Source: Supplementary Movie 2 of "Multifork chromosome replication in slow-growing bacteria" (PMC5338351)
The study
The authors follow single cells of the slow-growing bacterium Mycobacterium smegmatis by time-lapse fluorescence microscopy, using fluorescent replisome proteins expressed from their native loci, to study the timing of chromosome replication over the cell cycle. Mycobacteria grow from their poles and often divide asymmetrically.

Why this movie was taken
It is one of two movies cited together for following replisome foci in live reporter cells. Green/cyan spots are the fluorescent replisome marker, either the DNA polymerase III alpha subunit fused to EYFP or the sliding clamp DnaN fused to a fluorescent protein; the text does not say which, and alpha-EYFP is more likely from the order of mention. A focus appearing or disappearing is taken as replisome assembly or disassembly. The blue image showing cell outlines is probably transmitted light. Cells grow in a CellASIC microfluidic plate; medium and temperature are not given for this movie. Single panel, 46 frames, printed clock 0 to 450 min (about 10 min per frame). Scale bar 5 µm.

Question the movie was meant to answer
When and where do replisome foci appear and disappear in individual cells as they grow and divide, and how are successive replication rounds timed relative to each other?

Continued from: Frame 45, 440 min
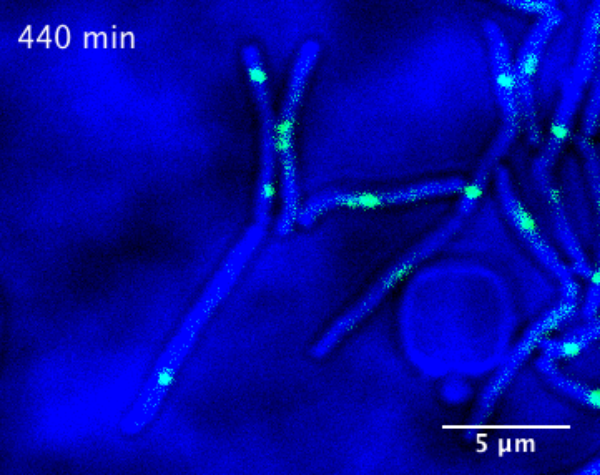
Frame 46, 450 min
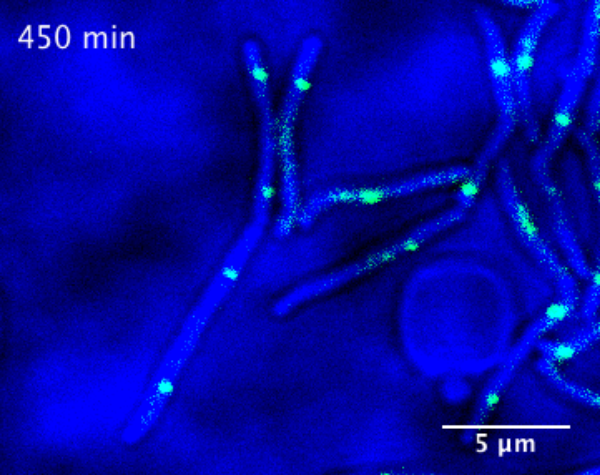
The growing-pole daughter now probably replicates four chromosomes before visibly dividing. In its growing-pole half, the focus first seen at 430 min gains a bright partner about 5 µm away, suggesting that segregated sister chromosomes initiated within about 20 min of each other. Its other pair persists, supporting initiation there, while the bend holds without tightening, so division remains unproven.

The new-pole daughter's upright cell is probably changing rounds at about 130 min: its old replisome loosens into a streak as a compact focus assembles 2 µm away. The side-arm cell keeps its bright replisome. The rod beside the support gains two foci about 4 µm apart from scattered polymerase, another likely paired initiation.

The inner sister swings its free end about 2 µm and bends near the neighbour's tip, through V-snapping or released pressure. The bend falls between its weaker replisome toward the free end and the pair begun at 430 min, where a division site would be expected. Both foci of that pair persist, and the nearer now lies within this cell, supporting the paired initiation.

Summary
Each *M. smegmatis* cell copies its chromosome with two replisomes, whose tagged protein forms foci while assembled and scatters when they come apart. Cells elongate and cycle without synchrony. In the best-followed lineage, a round ended by 30 min and two began by 40 min, probably on sister chromosomes. V-snapping at 50–60 min probably divided this cell, and a break at the same place was plain by 150 min. The inner sister's round ended by 180 min as two began about 5 µm apart, and it divided at 280–300 min. The outer sister's old round ended by about 200 min, two newer foci were present by then, and V-snapping followed at 230–240 min, about 180 min after its birth. Its daughters then differed. The larger, growing-pole cell gained two outer foci by 290 min while the old central one lasted to 330 min. The smaller cell lost its focus by 310 min, showed two by 320 min, hinged from 360 min and was clearly separated by 440 min. The growing-pole cell held four foci by 450 min, with division still unproven. Rounds probably lasted about 110–160 min, around the 149 ± 9 min reported for an alpha-EYFP strain (PMC6761567). Focus shifts and crossing cells blur some of these times.

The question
Partly answered. New foci usually appear as pairs, roughly 4–7 µm apart, before visible division, and each probably marks one segregated chromosome. Successive rounds follow two patterns. Often the old focus disperses and two assemble within about 30 min (20–40, 140–160, 170–180, 310–320 and 410–430 min). In the growing-pole daughter, new foci flank a persisting old one (290–330 min, arrows), so reinitiation probably preceded termination by 40–50 min; 430 min suggests another brief overlap, and the inner sister's new focus at 280 min coexisted with its old one until 310. The pair at 150–170 min (arrows) stays ambiguous. It could be separated sister replisomes of one round, or an overlapping round near the new pole, since that focus dimmed only at 180 min and brightened again on the same track. Without origin or terminus markers, new initiation and replisome separation remain hard to distinguish.

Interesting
First, of the outer sister's daughters, the larger reinitiated 20–30 min earlier, and only it clearly overlapped rounds. Starting a new round before division is known to be commoner and longer in cells born large (PMC5871693), so size could set the timing, but inherited pole and an earlier start are alternatives. This is one pair, so confidence is low; many sister pairs could be compared with an origin label and a pole-age marker.

Second, the growing-pole cell reached about 17 µm with four foci, while its sister divided after similar growth time. Replication and elongation may continue when septation lags, or a septum may be present but uncleaved. I am fairly sure of the foci, unsure of the septum. A membrane dye or Wag31 and FtsZ reporters would show it, and lower light doses would test for stress.

Third, single foci repeatedly split by about 0.6–1.1 µm and merged again (200–220, 240–260, 260–270 and 370–380 min). Replisome splitting and merging is also reported in this species by others (PMC6761567), so sister replisomes may move independently along nearby DNA. Confidence is moderate, since defocus could mimic merging; faster three-dimensional imaging with a second replisome tag would test it.

